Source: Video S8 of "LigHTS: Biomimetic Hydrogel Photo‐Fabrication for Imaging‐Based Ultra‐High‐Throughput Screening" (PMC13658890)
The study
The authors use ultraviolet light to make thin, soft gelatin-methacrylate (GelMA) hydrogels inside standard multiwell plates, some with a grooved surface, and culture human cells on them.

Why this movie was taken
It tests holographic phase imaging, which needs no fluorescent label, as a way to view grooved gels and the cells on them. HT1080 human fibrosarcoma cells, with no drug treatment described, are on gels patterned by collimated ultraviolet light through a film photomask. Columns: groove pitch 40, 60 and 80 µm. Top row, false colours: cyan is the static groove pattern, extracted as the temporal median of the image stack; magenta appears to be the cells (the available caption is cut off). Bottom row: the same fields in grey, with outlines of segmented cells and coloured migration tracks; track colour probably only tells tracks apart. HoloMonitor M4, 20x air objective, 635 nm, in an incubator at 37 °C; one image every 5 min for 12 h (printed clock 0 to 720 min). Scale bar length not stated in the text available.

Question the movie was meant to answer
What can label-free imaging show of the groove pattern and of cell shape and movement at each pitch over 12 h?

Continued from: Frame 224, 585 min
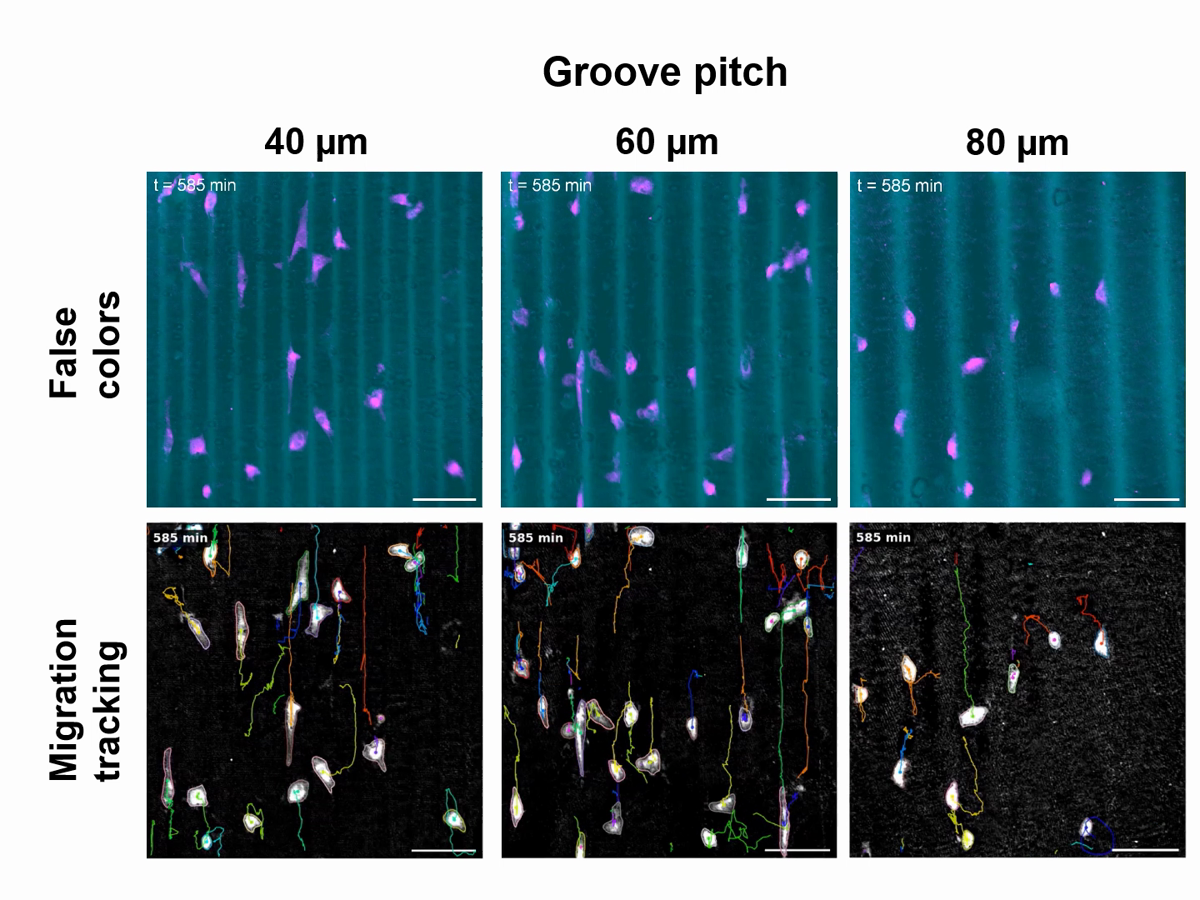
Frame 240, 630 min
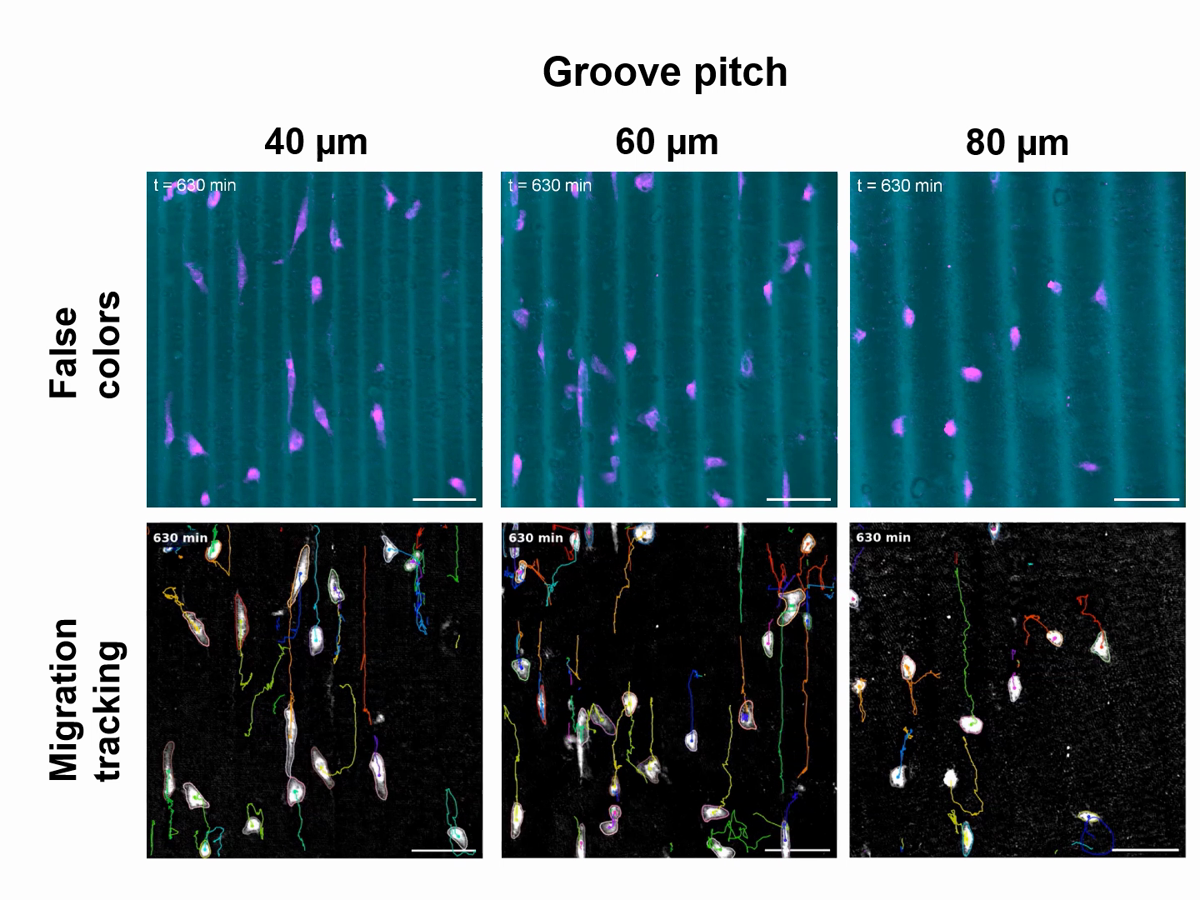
Contact and crosswise spreading lose ground to the grooves at 40 and 60 µm, with contraction or separation often coming before realignment. At 40 µm, the three-cornered former partner draws in its corners, clears its neighbour and moves down the groove as a compact, upright cell by about 620 min. The cornered lower-right cell becomes a groove-aligned spindle between about 605 and 615 min, probably as sideways adhesions release and axial protrusion takes over. The two upper-right bodies move farther apart, further supporting separate cells.

At 60 µm, one member leaves the oblique contact group and travels down its groove, while the remaining cells turn more upright. Contact therefore interrupted guidance without abolishing it.

At 80 µm, the lower cell continues along its groove but loses its taper and rounds into a phase-dense, slightly ragged body by 630 min. Contraction, blebbing or mitotic entry could explain this; no daughters appear. The crosswise cell above gathers in, while a lower-right cell stretches across the grooves, so axis choice there remains loose.

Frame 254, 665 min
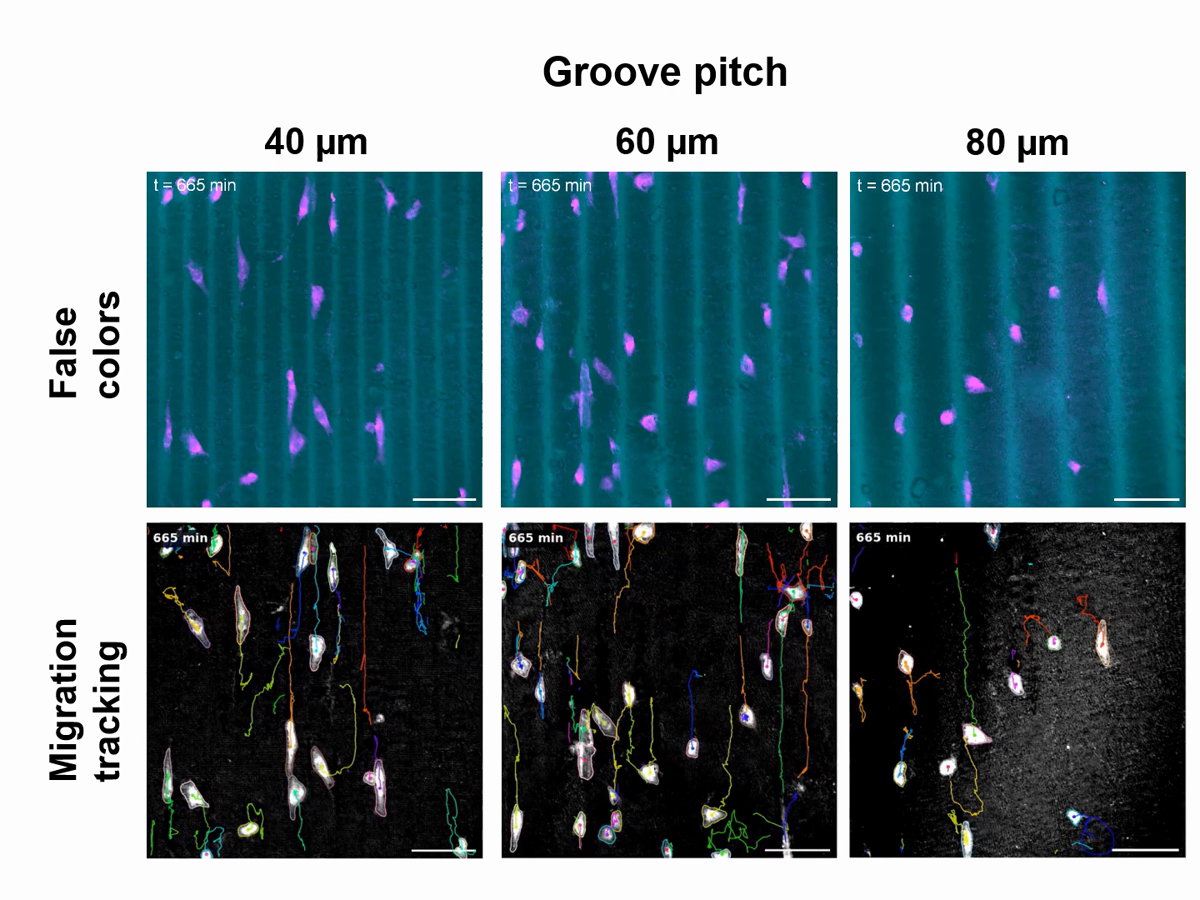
Guided cells are now resetting mainly by withdrawing tails and side arms, and contact loosens further at 60 µm. There, the oblique upper-right group resolves by about 645 min into a crosswise upper cell and a lower cell lying closer to the groove axis, while the member that left earlier continues down its groove. Elsewhere, a many-cornered cell rounds up, so losing sideways arms does not guarantee alignment.

At 40 µm, the long upper spindle draws in its curved lower tail and shifts up the groove, while the nearby compact cell lengthens and moves down. Neighbours choosing opposite directions again fits polarity set within each cell.

At 80 µm, the ragged, phase-dense cell smooths but stays single, giving mitosis no support yet. The round cell above it re-spreads into a cornered shape by 660 min, also undivided. The lower-right cell loses its crosswise tails by about 645 min, probably through contraction, while the upper-right cell narrows along the groove. Their shapes persist through the new background haze at 665 min.

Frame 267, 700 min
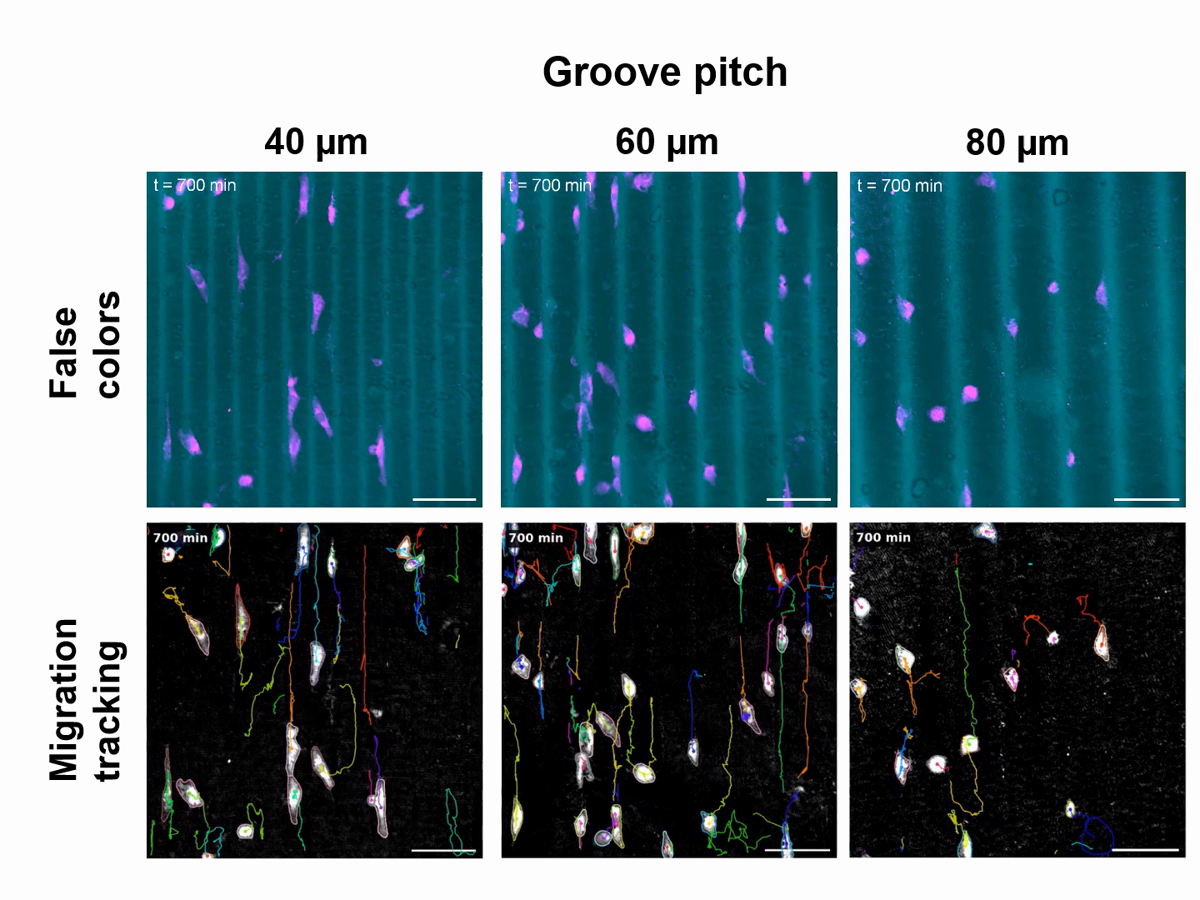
The last of the 60 µm contact group returns to the groove axis, showing again that contact delays guidance without abolishing it. The upper cell stays crosswise until about 680 min, gathers by 690 min, and stands upright by 700 min, probably after myosin stripped its sideways adhesions. The two cells below it keep moving down their grooves, so the group has separated. Below them, another cell trails an oblique tail from about 680 min, so alignment is still being lost elsewhere.

At 40 µm, the compact upper-central cell draws out into a groove-aligned spindle. The separated upper-right bodies come back together, fitting two motile cells that meet repeatedly.

At 80 µm, the recently cornered cell rounds again by about 680 min, while its phase-dense neighbour drifts sideways, still round and single. About 70 min of rounding without daughters favours weak adhesion or sustained contraction, though delayed mitosis remains possible. The small lower-right cell turns upright, but the central cell becomes cornered, so guidance stays loose here.

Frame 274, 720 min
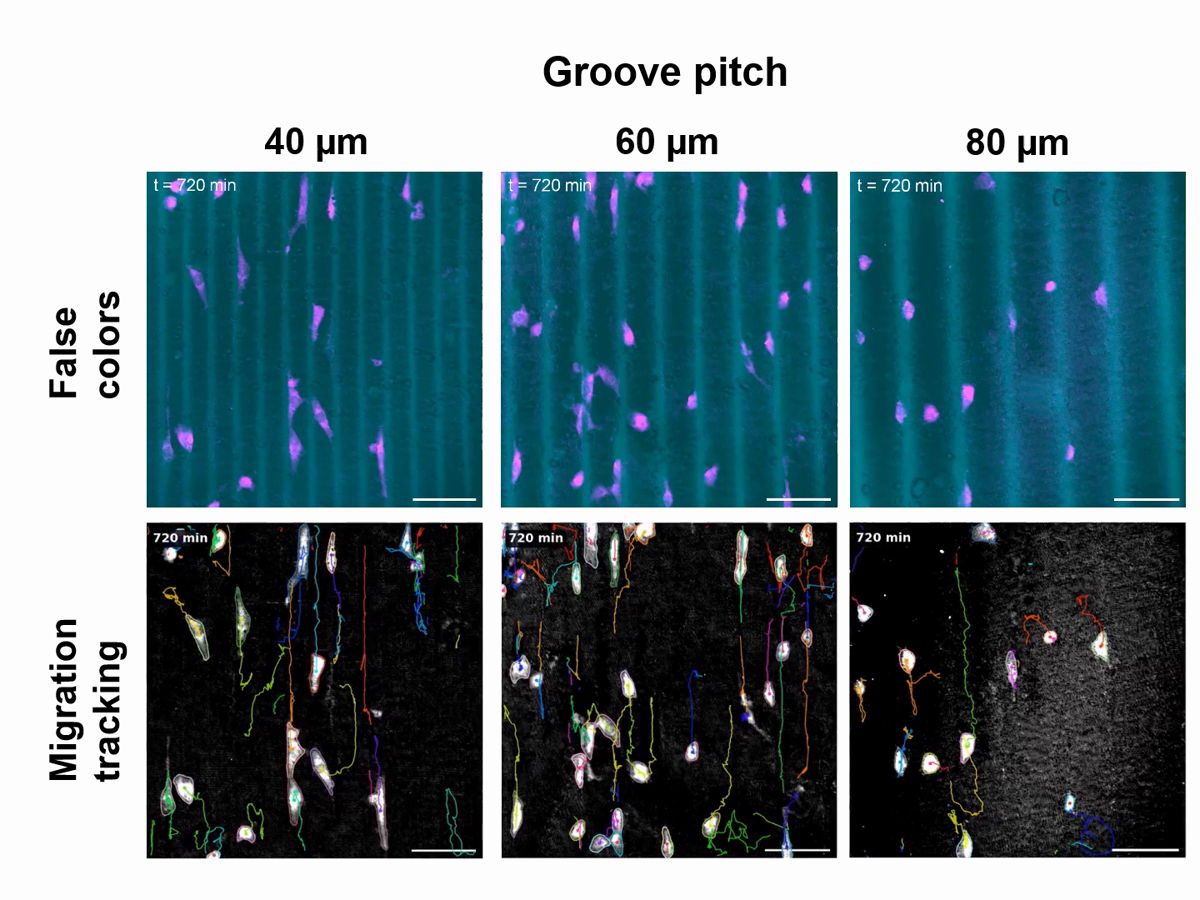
The recording closes with guidance still acting as a reversible bias, most clearly at 80 µm. There, one of the two rounded lower cells draws out into a groove-pointing teardrop by about 710 min, and the central cornered cell narrows onto the axis, probably as axial protrusion outlasts sideways adhesion. The other rounded cell shifts slightly and becomes angular, still single. Re-spreading without daughters makes sustained contraction or weak adhesion likelier than mitosis. The haze at 720 min affects the background, not these shapes.

At 40 µm, the upper central spindle leaves a long, slightly oblique tail and the lower-right spindle lengthens along its groove, while a central cell broadens into corners against its neighbours.

At 60 µm, the two former contact-group cells keep moving down their grooves. The oblique-tailed cell below them thins to a faint strand, through stretching or partial detachment; its fate stays open. To the left, neighbouring cells form an arch across the grooves, so contact still competes with alignment.

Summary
HT1080 cells crawl by extending a front, gripping the gelatin gel and pulling in the rear. The grooves bias this cycle along one axis without fixing a direction. Many cells were already aligned at 0 min, a few were travelling by 70 min, and by 410 min several had left nearly straight paths many cell lengths long; the long 40 and 60 µm runs advanced at roughly 40 µm per hour.

Alignment was repeatedly lost and regained. At 60 µm, one long-running cell splayed by about 325 min, collapsed by 475 min and became a groove-aligned spindle by 530 min. At 40 µm, touching cells branched, bridged grooves (450 min) and later separated. A 60 µm contact group lay crosswise around 565–585 min, then resumed guided travel by 700 min. At 80 µm, fewer cells were present and crosswise or rounded shapes were common, yet one cell still made a long axial run. Myosin contraction probably cleared sideways adhesions before many realignments, though neither was imaged. At 60 µm, one faint cell rounded at about 325 min and cleaved into two near-equal bodies at 360–365 min, a clear division; a second rounded at 330 min and parted at 385–390 min, a probable one.

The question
The movie answers partly. Label-free imaging clearly shows a distinct, regular stripe pattern at each pitch, and it follows elongation, rounding, division, contact and migration over 12 h. The 0, 255, 585 and 720 min frames show this best. Long axial tracks appear at all three pitches, more of them at 40 and 60 µm; wandering paths also occur at each. A pitch effect is not established: at 40 and 60 µm about 70–80% of elongated outlines lay within 20° of the grooves at the start, middle and end, while at 80 µm the share swung from under half to nearly all with few cells. There is one field per pitch and no flat gel here. The stripes do not reveal groove depth, which mattered most to fibroblasts on much narrower grooves (PMC10709656), or whether cells occupy valleys or ridges. Reconstruction failure at 80 µm (395, 410 and 470 min) can corrupt outlines and tracks, one 60 µm track jumps between two cells that meet at 30–35 min, and phase alone left most rounding events unexplained.

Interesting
First, neighbouring 60 µm cells ran in opposite directions along their grooves (255 and 410 min frames). The topography may set an axis while each cell chooses its own front. I am confident of the motion, moderately of the meaning. A Rac or PI3K activity reporter, with direction statistics across many cells, would test it.

Second, several misaligned cells compacted before realigning, most clearly at 60 µm from 450 to 530 min. Contraction may act as an axis reset. Confidence is moderate, because other cells narrowed without collapsing and some compacted without aligning. Paxillin and actin imaging with and without mild ROCK or myosin inhibition would test it.

Third, an 80 µm cell travelled nearly 290 µm along its groove while mostly compact or round, without visible daughters (255, 410 min). It may use a weakly adhesive, contractile mode; HT1080 cells can be pushed into amoeboid movement, but that was induced and in 3D collagen (PMC7253430). Confidence is low; drift or delayed mitosis is possible, though the clear 60 µm division took only about 40 min from rounding to two bodies. A histone or cell-cycle reporter, adhesion imaging and a flat control would separate these.

